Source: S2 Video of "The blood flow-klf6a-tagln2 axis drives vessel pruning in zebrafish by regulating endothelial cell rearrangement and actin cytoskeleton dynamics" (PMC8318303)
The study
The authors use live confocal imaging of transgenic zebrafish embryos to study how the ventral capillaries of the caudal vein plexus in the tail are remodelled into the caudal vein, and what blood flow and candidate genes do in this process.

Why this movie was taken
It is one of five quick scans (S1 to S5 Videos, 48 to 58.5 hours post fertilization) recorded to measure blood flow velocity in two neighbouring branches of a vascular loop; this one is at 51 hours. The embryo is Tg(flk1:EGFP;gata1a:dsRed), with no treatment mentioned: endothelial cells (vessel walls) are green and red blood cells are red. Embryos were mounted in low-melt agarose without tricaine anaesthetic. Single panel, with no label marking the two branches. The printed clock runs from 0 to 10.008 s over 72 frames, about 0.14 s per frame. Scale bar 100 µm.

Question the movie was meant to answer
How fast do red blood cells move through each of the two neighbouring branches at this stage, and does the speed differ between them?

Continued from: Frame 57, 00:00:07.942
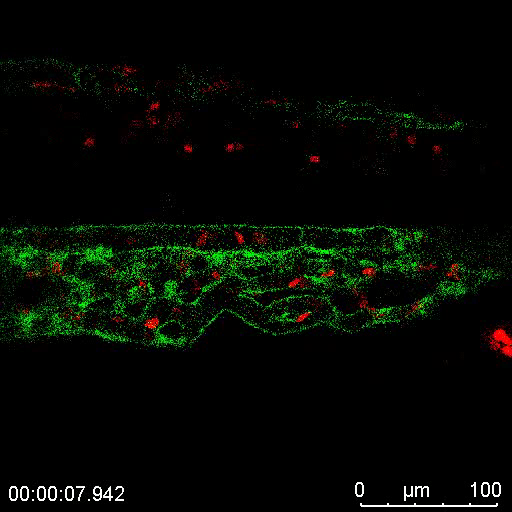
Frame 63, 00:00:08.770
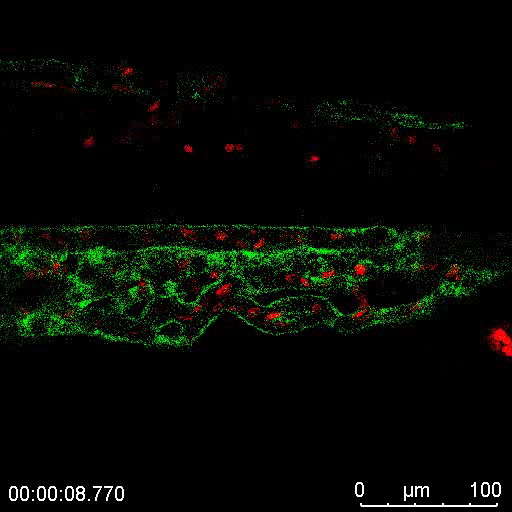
Both branches empty together, giving the closest thing so far to a phase-matched comparison. Between 7.942 and 8.088 s, the single bright gata1a:dsRed cell in each branch leaves and two bright cells appear at the notch. Matching each branch to the nearer side of the outlet gives about 0.37 mm/s for the dorsal channel and 0.36 for the arch; even swapping them changes little. If the arch cell instead became the dim signal ahead of it in the ventral arm, it moved at only 0.14.

The outlet crowds, then clears by 8.361 s. A second bright cell lies in the ventral arm at 8.224 s and, if it became the cell near the rejoining point, moved at about 0.21. In the next scan, ordered links give the arch about 0.26 to 0.31 mm/s and the dorsal channel 0.18, but the dorsal cell is dim. Several cells then line the dorsal channel and vanish by 8.634 s with almost nothing left at the outlet, so they either ran fast or left the plane. The last scan gives 0.15 to 0.20 in the arch and 0.15 dorsally by nearest matching.

No branch or arm leads reliably here, though cell exchange could hide a difference. The dsRed cell beside the dorsal channel holds.

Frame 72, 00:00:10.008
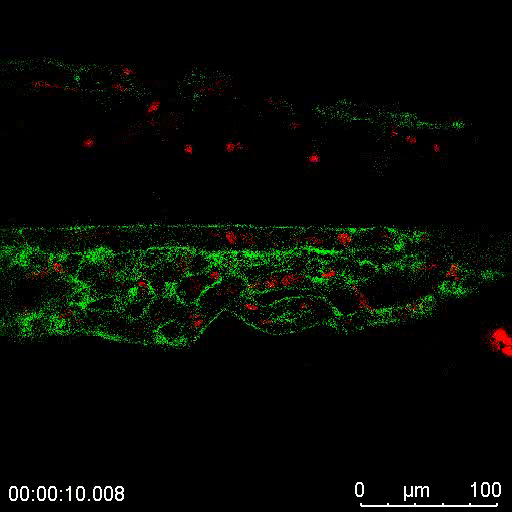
Both branches keep perfusing through to the end of the movie, emptying and refilling. The arch is nearly empty at 9.043 s, refills by 9.179 s, and gata1a:dsRed cells crowd the outlet at 9.316 s, which clears by 9.862 s. Over this last stretch the arch's cells pass the island along the dorsal arm, with no clear cell beside it in the ventral arm. Over the whole movie cells lie beside the island in the dorsal arm about four times as often as in the ventral arm, so the small loop inside the arch is already unequally supplied.

The final scan shows how ambiguous single links are. If the elongated arch signal supplied the junction cell, it moved at about 0.31 mm/s, while nearest matches in the dorsal channel give only 0.06 to 0.12. But the new cell headward of the notch could have left the dorsal channel at about 0.4, and the arch's dim cell could have moved at just 0.06. Pooling all scans, the commonest shift is about 0.3 mm/s in the dorsal channel and about 0.5 in the arch, so the slow nearest matches are probably underestimates; this difference is tentative.

The fixed cell beside the dorsal channel and several inner-plexus cells hold for about 10 s, favouring lodging, residence in the tissue or stagnation over slow transit. The endothelial layout is unchanged, so this scan records flow, not remodelling.

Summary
The heart drives blood tailward through the dorsal aorta, and it returns headward through the caudal vein plexus, still a mesh of endothelial channels at 51 hours. Two neighbouring ventral channels, an arched lumen and one dorsal to it, converge near the ventral notch, and both carry gata1a:dsRed erythrocytes headward throughout. The arch is itself split by a slim endothelial island. Cells lie beside the island in its dorsal arm in roughly 30 to 35 of the 72 scans, but in its ventral arm in only 6 to 8, although the two arms look similarly wide. Supply to the two larger channels alternates: it favours the arch early and the dorsal channel around 2.3 to 3.4 s. Uneven partitioning at upstream forks probably explains both patterns.

Flow is uneven in time. The arch empties or the outlet fills near 3.83, 4.38, 5.88, 7.53 and 8.09 s. Meanwhile several inner-plexus dsRed cells and one beside the dorsal channel hold position for 10 s. Wall layout does not change, because remodelling takes much longer than this scan.

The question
Partly. Which branches were measured is unmarked. The two arms around the island are the likeliest loop, and there the red cell supply is clearly unequal, with the ventral arm the poorer. Their speeds cannot be separated, because too few cells pass the ventral arm: candidate links there run from about 0.14 to over 0.4 mm/s, overlapping the dorsal arm. If the loop is instead the arch and the dorsal channel, the commonest shift over all scans is about 0.5 mm/s in the arch and about 0.3 (perhaps 0.4) in the dorsal channel, against about 0.55 in their shared outlet and 0.6 in the aorta. That difference is tentative: the arch peak is weaker in the second half, and the one phase-matched pair (7.942 to 8.088 s) gives 0.36 and 0.37. Some intervals, such as 7.532 to 7.668 s, look coherent at only about 0.25 mm/s, so speed probably varies within the beat. Nearest-neighbour links of 0.1 to 0.2 mm/s do not stand out when scans are pooled and are probably underestimates, since cells can cross most of a branch between scans.

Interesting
1. The ventral arm may be the branch being pruned. In the other movies of this series, which appear to show the same fish, it carries cells about as often as the dorsal arm at 48 hours (23 against 17 scans) and none at 53.5 and 56 hours, while the dorsal arm keeps flowing. At 51 hours it would be caught losing its supply. Focal plane could contribute. A faster line scan of each arm would give its speed, and a plasma tracer would show whether plasma still flows when red cells are rare.

2. Some dsRed cells remain fixed while neighbours stream past. They may adhere, sit in stagnant segments, or be erythroid cells resident in the tissue, because central branches of this plexus serve as a haematopoietic niche [PMC10706262]. Immobility is clear; the cause is not. Volumetric imaging with a plasma tracer would show whether each cell lies inside a perfused lumen.

3. Surges sometimes recur about 0.55 s apart, but a rhythm is not established: the arch's emptiest scans fit it only weakly and the outlet does not. It would mean about 110 beats per minute, against 142 and 173 reported at 48 and 50 hours [PMC8589177]. Recording the heart alongside faster tail imaging would settle it.

4. A flk1:EGFP ring, about 15 to 20 µm across, stands against the ventral wall headward of the notch, and blood passes dorsal to it. Like the island in the arch, it is larger than the 4 µm limit used for transluminal pillars in this plexus, so both are better called intercapillary meshes [PMC10706262]. Such meshes grow, reshape and merge during simplification; whether these two fuse with the vein wall needs time-lapse over hours.

